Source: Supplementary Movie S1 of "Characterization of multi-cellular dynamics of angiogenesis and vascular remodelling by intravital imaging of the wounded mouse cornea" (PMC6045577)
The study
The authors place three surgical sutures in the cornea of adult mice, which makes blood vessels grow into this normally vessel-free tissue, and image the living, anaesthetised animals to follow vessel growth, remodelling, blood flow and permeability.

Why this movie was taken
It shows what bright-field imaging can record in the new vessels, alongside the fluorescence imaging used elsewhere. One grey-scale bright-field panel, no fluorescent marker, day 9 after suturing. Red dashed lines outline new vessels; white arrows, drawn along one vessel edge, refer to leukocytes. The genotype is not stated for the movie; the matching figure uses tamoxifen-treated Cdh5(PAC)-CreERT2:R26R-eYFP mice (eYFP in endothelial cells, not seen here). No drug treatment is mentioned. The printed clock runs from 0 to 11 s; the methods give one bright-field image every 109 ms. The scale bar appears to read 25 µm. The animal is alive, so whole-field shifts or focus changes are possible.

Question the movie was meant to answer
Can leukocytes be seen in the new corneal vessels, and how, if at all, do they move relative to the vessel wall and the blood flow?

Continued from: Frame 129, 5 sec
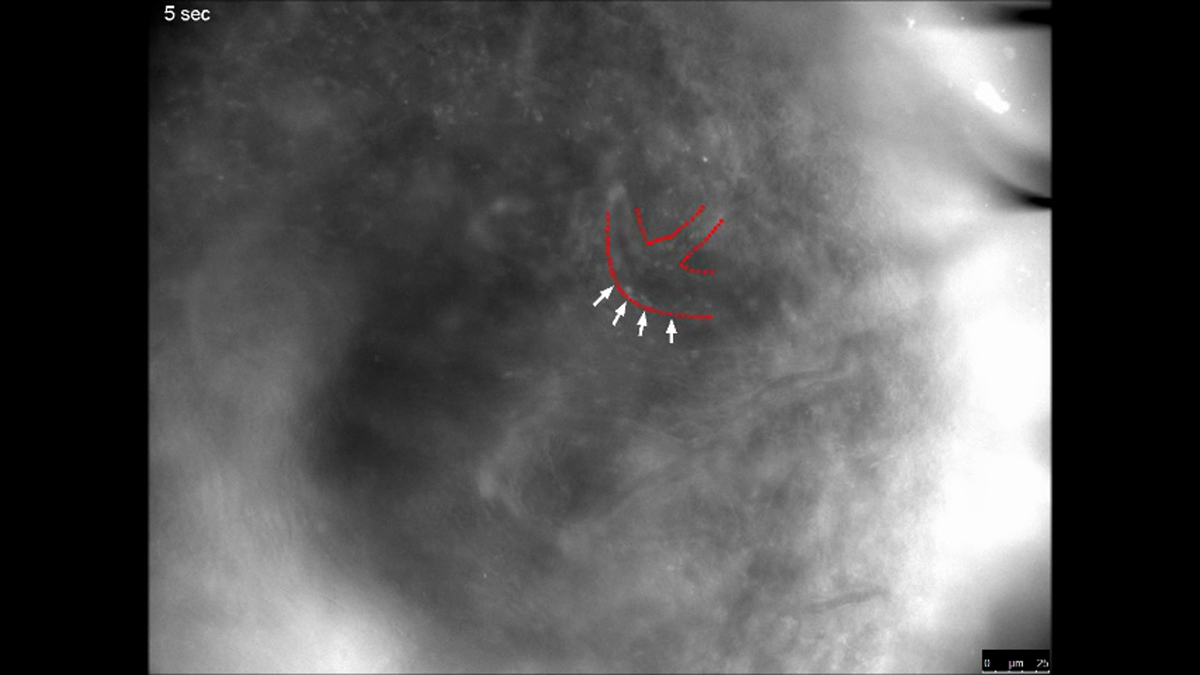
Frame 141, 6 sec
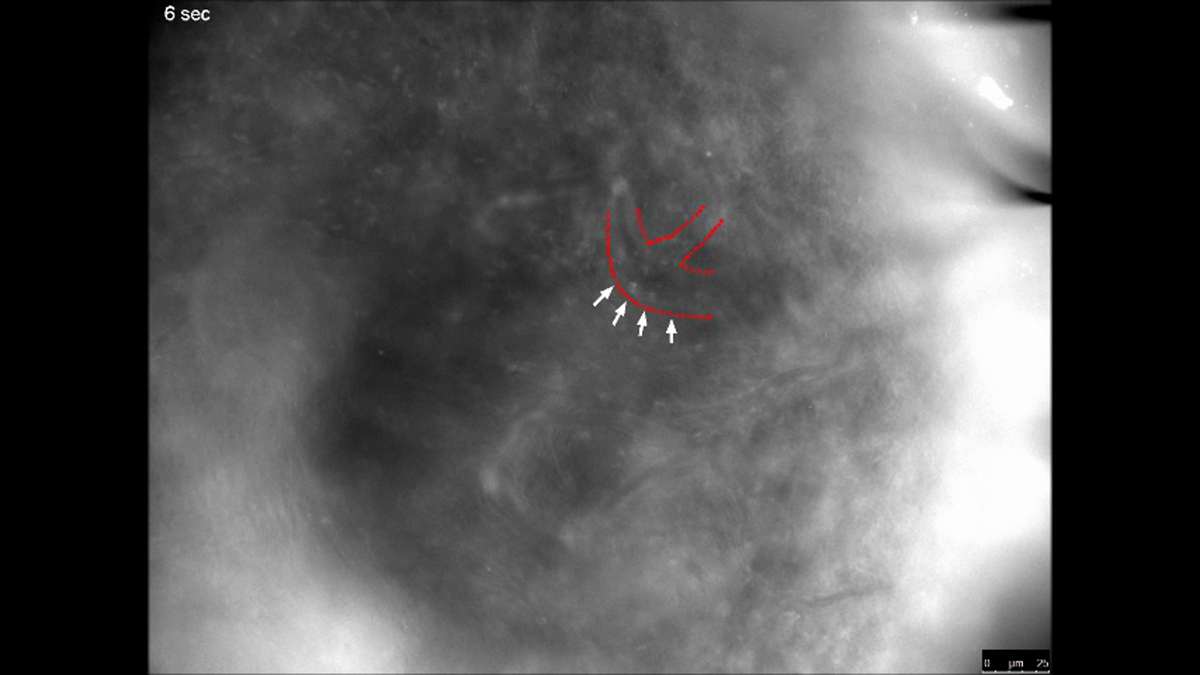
The rolling leukocytes hold on through a breathing-like stroke and keep their spacing and direction. The stroma shifts by about 5 µm in two quick steps, holds, then slips partly back, and both bodies ride with it. Relative to the tissue, the rear one gains a little under 1 µm between the first two arrows, while the front one gains about 2 µm and reaches the third arrow. The front body is faint here, so its gain is less secure. Cells that stay attached while the vessel is displaced must be held to the wall, though not firmly enough to stop.

Another pale body moves out of the junction into the narrower side limb, away from the descending limb. With bodies also leaving past the fourth arrow, this suggests that the descending limb supplies the junction and the other two drain it. The inference rests on slow bodies, because passing red cells are still not resolved.

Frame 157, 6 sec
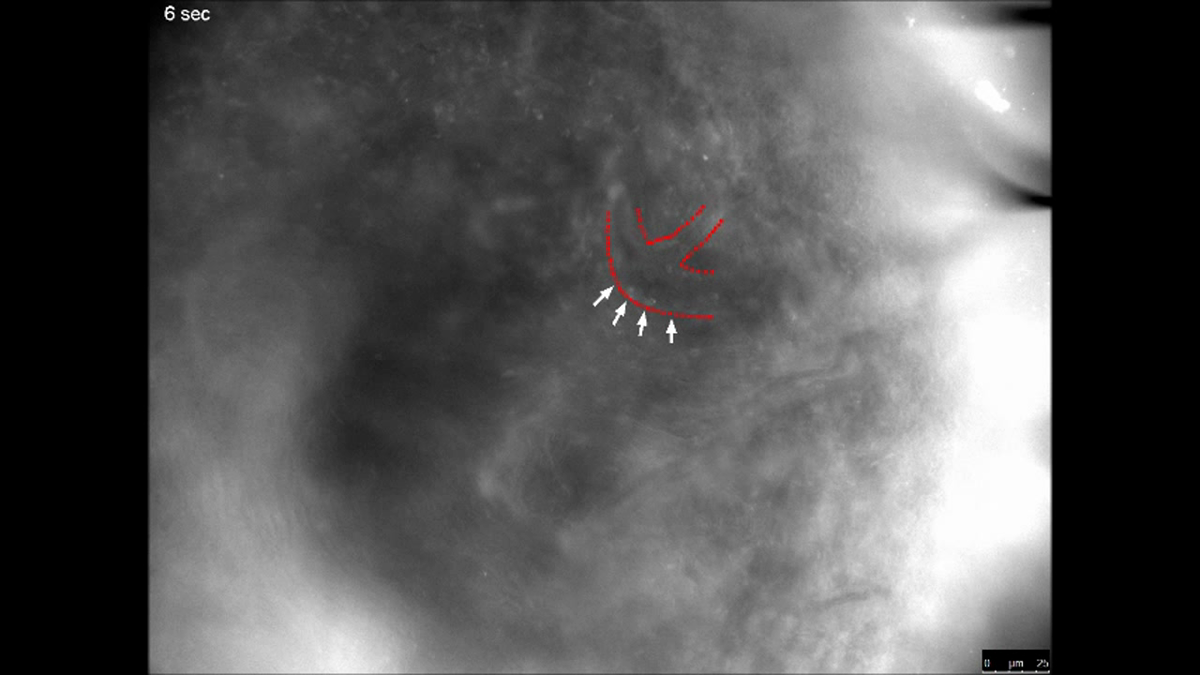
The rear leukocyte nearly halts just before the second arrow, gaining only about 0.3 µm in 0.7 s, while the front one rolls on past the third arrow by about 2 µm, at nearly 3 µm/s. A pause in one cell beside steady motion in its neighbour points to a local cause, such as more selectin or integrin bonds under that cell, and not to a change in flow shared by both. The movie cannot show which molecules hold it.

The stroma slips back by about 2 µm, mostly in the first half, carrying the pale cap of the descending limb toward the junction. The rear body dims and changes shape as focus shifts, so part of the apparent halt could be optical. Beyond the fourth arrow another small body passes along the wall, away from the junction, at about 10 µm/s. In the side limb a pale body also continues outward. The lumen flickers from image to image, but no single red cell can be followed.

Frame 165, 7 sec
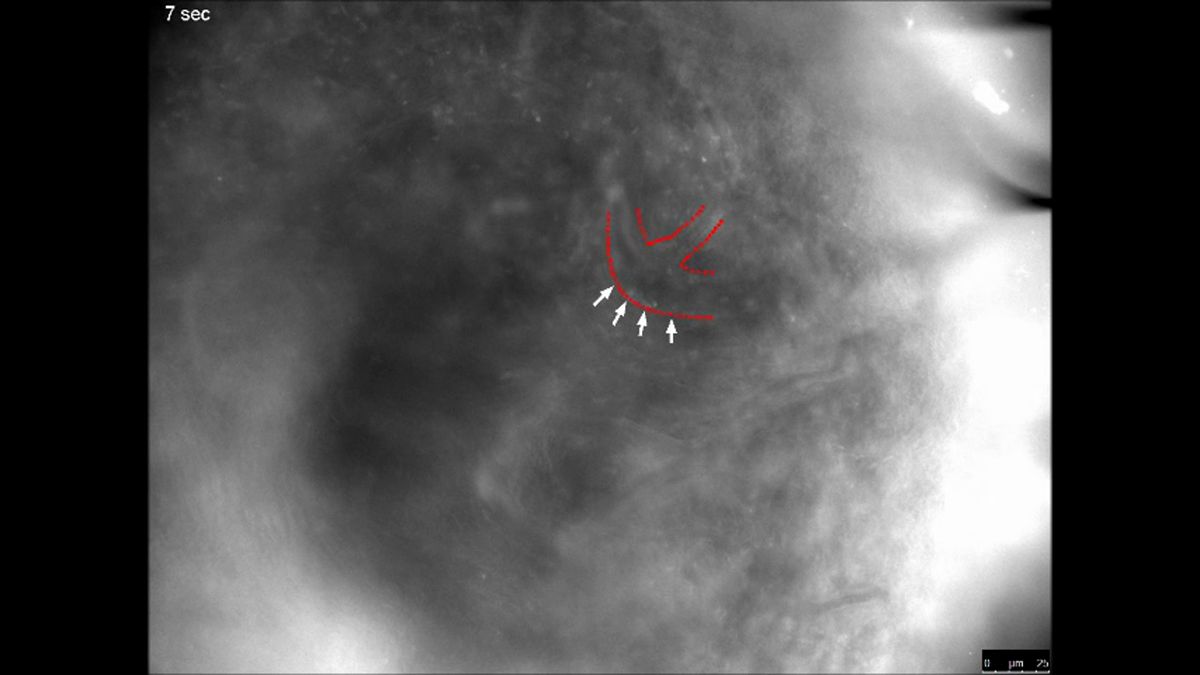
The rear leukocyte moves again after its near halt: it gains about 1 µm in a third of a second, roughly 2.5 µm/s, and reaches the second arrow. The front one gains about as much and lies some 2 µm beyond the third. The stroma shifts by less than 1 µm, so tissue movement explains little of this. Stopping and restarting in place suits rolling, in which bonds at the rear must break before the cell can go on, and shows that the pause was not permanent arrest.

The two bodies are the brightest members of a loose pale row along the wall; fainter material between them keeps its place and could be endothelium or arrested cells. Focus slowly changes as fibrous texture sharpens below the junction and the descending limb's dark core and pale margins become clearer. Bodies nearer the middle of the junction also drift away from the descending limb. Red cells remain unresolved.

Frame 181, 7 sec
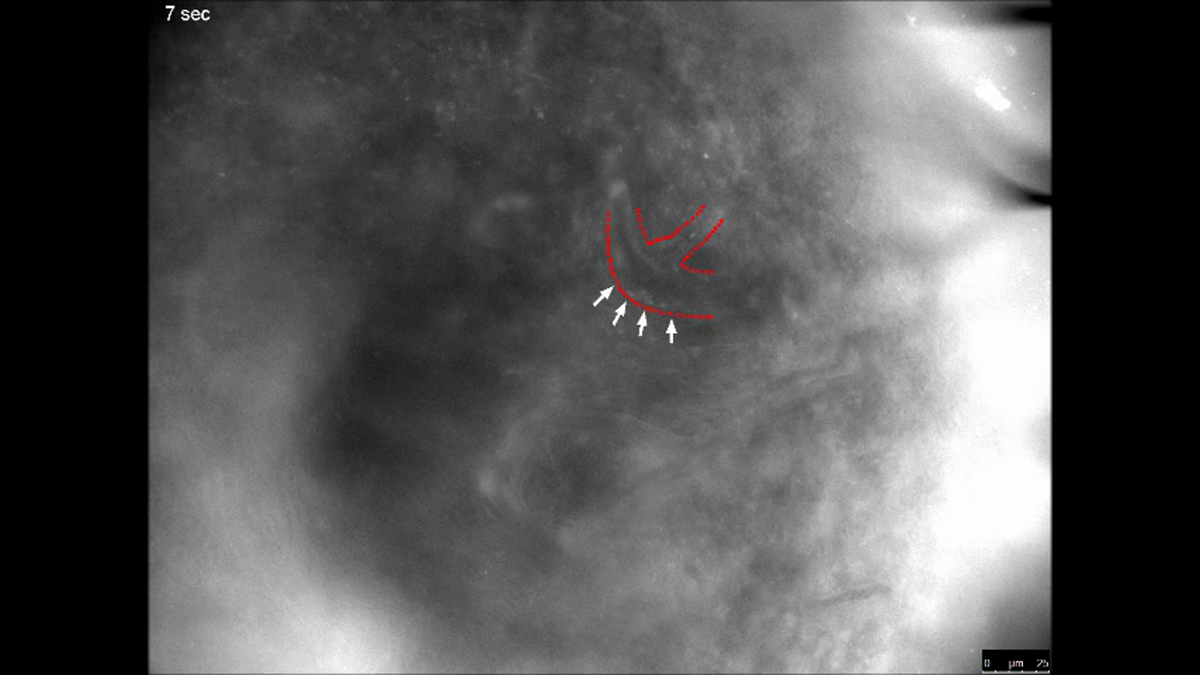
The rear leukocyte speeds up and rolls clear of the second arrow, gaining nearly 4 µm along the endothelium in 0.7 s, over 5 µm/s. Pale material stays behind at the second arrow, so a body that had looked single now separates into a moving cell and something fixed, either an arrested leukocyte or an endothelial nucleus. The front body fades but can still be traced beyond the third arrow, gaining about 3 µm. It has dimmed, and there is no sign that it detached.

The cornea makes a quick stroke of about 4 to 5 µm early in the interval, then slips back, ending only 1 to 2 µm from where it began. The vessel becomes clearer too: the pale-edged dark core of the descending limb can be followed round into the junction, which supports one continuous tube. Haemoglobin could contribute to the darkness, and the lumen's flicker suggests perfusion, though no passing red cells are resolved.

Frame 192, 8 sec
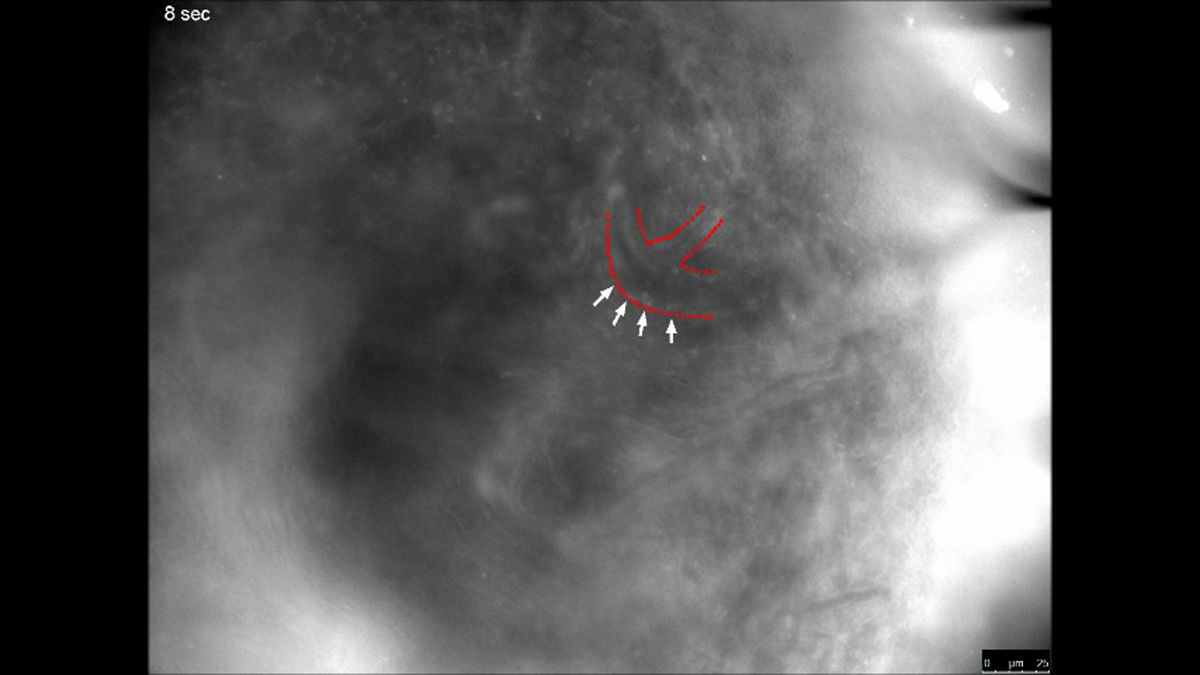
Both leukocytes keep rolling during a quiet spell. The rear one gains about 2 µm, at 4 µm/s, and nears the third arrow; the front one gains about 3 µm, at about 6 µm/s, and comes close to the fourth. The stroma shifts by only about 1 µm, so this advance is the cells' own. Their speeds are higher than near the first two arrows, perhaps because shear rises or adhesion weakens toward the limb they are entering.

The fixed pale material near the second arrow fades instead of moving. It does so as the descending limb's dark core and pale margins soften and fibrous stroma below the junction blurs, so loss of focus is the likely cause. The moving bodies stay recognisable against the wall, with the front one small. Other pale bodies continue to drift out through the side limb. Single red cells are not resolved, so the blood's own speed is still unknown.

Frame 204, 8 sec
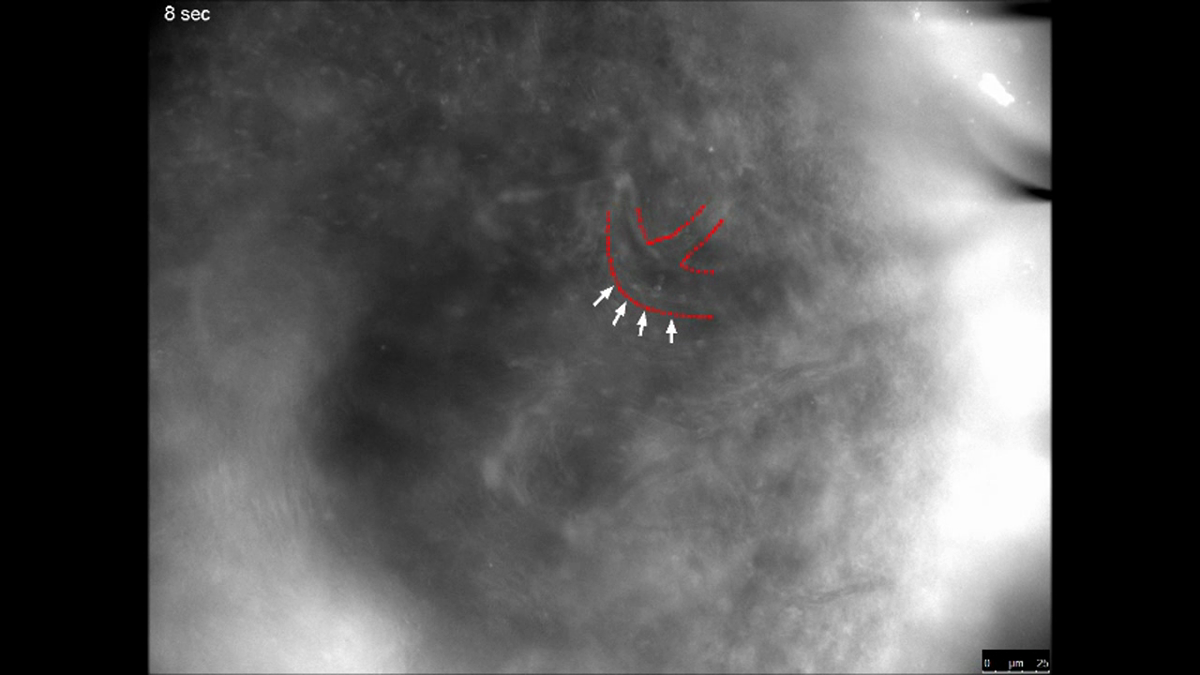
The rolling leukocytes pass two more of the marked positions while the cornea makes another stroke. Relative to the tissue, the rear body gains about 2 µm and reaches the third arrow, and the front one gains about 2.5 µm and passes the fourth, at roughly 3.5 and 4.5 µm/s. The stroma is almost still for most of the interval, then shifts by 4 to 5 µm and holds. The bodies sit farther from the drawn wall because the limb's pale cap and stromal specks have moved with them.

The stroke also restores focus. The descending limb regains its dark core and pale margins, and a pale body reappears near the second arrow, where the fixed material was before it faded. It has not advanced, so an arrested leukocyte or an endothelial nucleus there fits better than another rolling cell. Rolling and stationary bodies therefore lie along the same stretch of wall. No individual red cell is resolved for comparison.

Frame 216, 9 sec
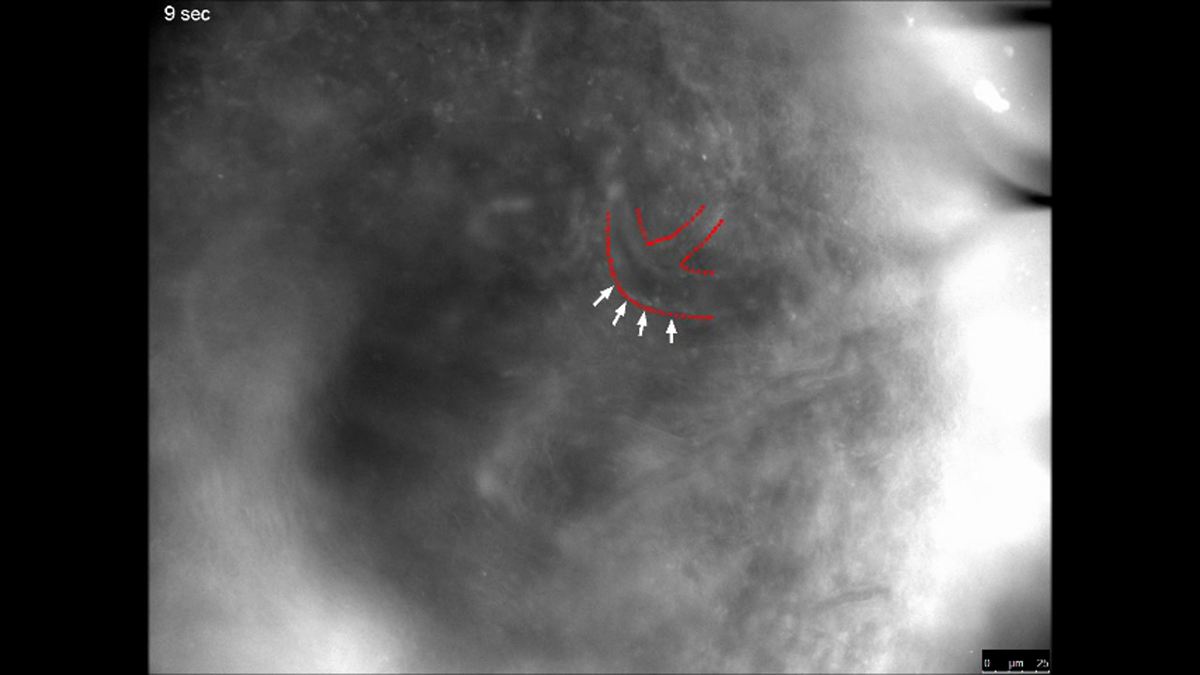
Rolling continues as the cornea recovers from its stroke. The rear leukocyte gains about 2 µm along the endothelium, at 4 µm/s, and moves past the third arrow. The front one, now faint, gains about 3 µm beyond the fourth. These gains remain after allowing for the stroma, which is still at first and then slides back by about 4 µm, mostly later in the interval. The pale cap and specks beyond the vessel move with it.

The bodies end closer to the drawn wall only because the tissue has returned under the fixed outline, so this is not new adhesion. The body near the second arrow does not advance and dims as focus shifts. The descending limb's dark core and pale margins stay recognisable. Pale bodies nearer the middle of the lumen drift the same way as the wall cells, which supports flow from the descending limb into the limb beyond the fourth arrow. Red cells are not resolved.

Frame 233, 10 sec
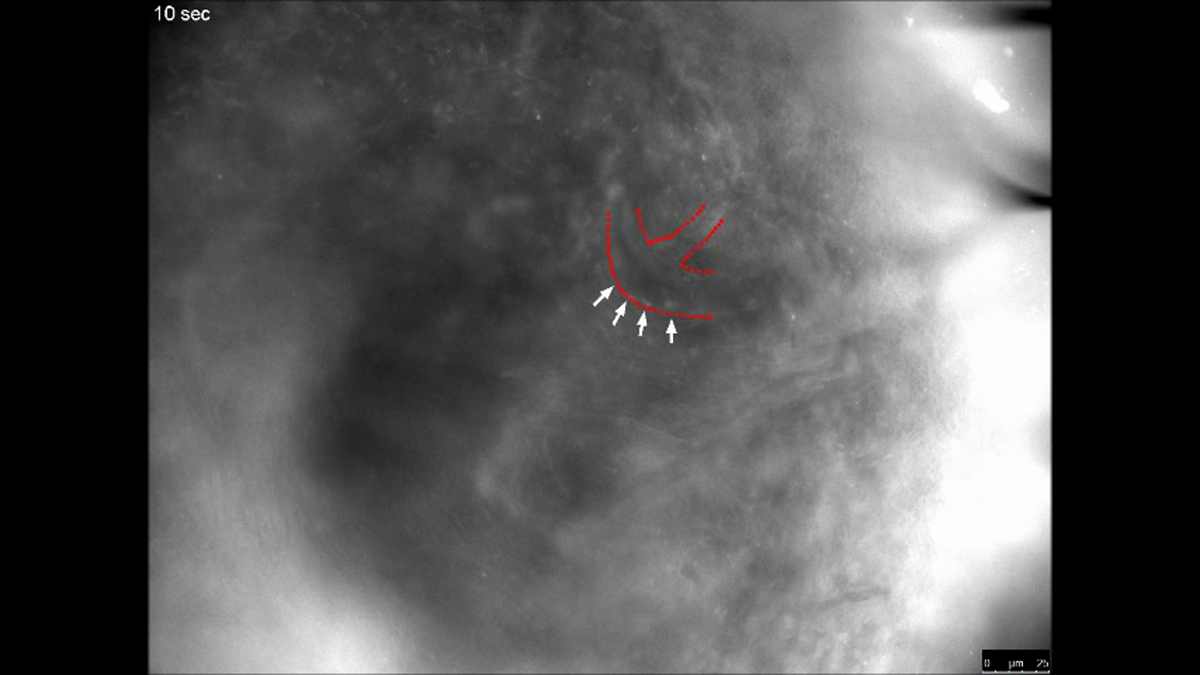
The rear leukocyte rolls faster and is especially easy to follow: it moves step by step from just past the third arrow almost to the fourth, gaining about 5 µm in 0.75 s, near 6.5 µm/s. The limb's pale cap and the specks beyond the vessel stay within about 0.5 µm, so tissue movement cannot explain it. A fixed endothelial nucleus could not travel this way. The speed is well above monocyte crawling, at most about 0.6 µm/s even in the carotid (PMC8485030), and suits a cell slowed by short-lived bonds.

The front body is faint but also quickens, gaining about 6 µm into the limb beyond the fourth arrow. Both cells are thus faster here than near the first two arrows, which hints at higher shear or weaker adhesion along this part of the wall. Paler material behind stays put and may be arrested cells or endothelium. Single red cells remain unresolved.

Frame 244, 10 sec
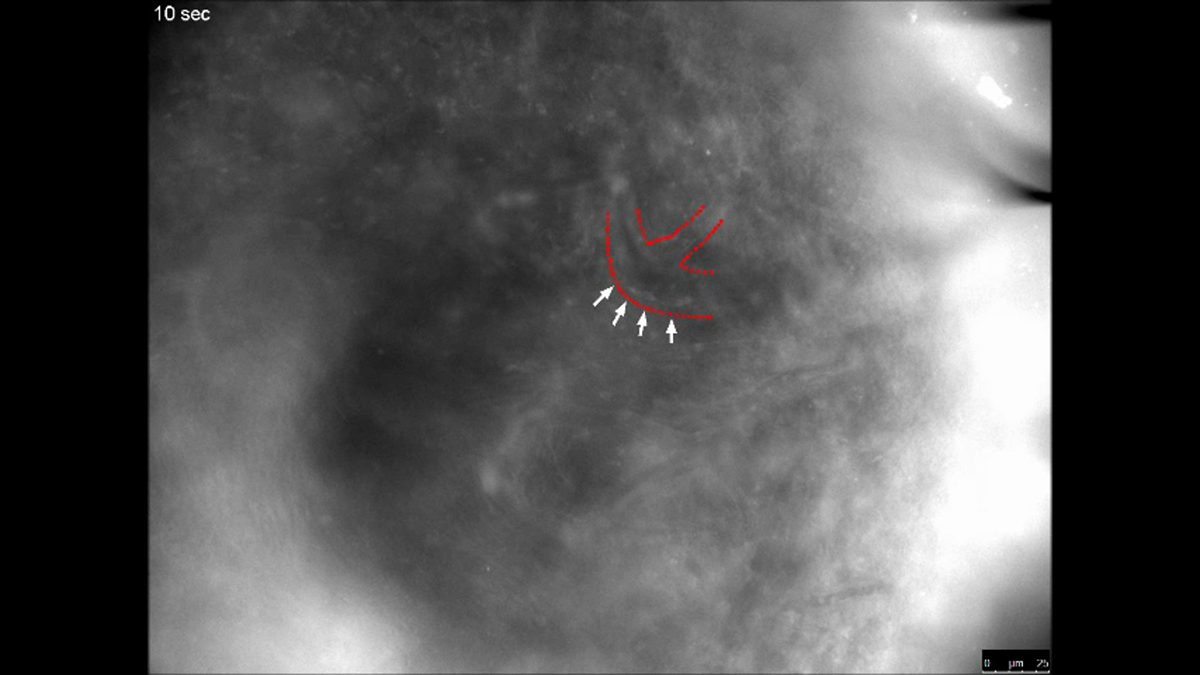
The leukocyte that was nearing the fourth arrow rolls past it, and the stroke does not hide this: allowing for the tissue, it gains about 3.5 µm in half a second, near 7 µm/s. Toward the end it draws out into two bright spots along the wall. Either two cells had overlapped and now separate, or two refractile parts of one cell are becoming distinct.

The stroma first dips by over 2 µm, then jumps by 6 to 7 µm, holds, and slips partly back, ending 2 to 3 µm from where it began. This brings the vessel into clear focus. An elongated pale body reappears near the second and third arrows, in the place where one has repeatedly returned with focus, so it is probably arrested or part of the wall. The bodies sit farther from the drawn outline because the whole limb has moved, so they have not detached. No red-cell stream is resolved.

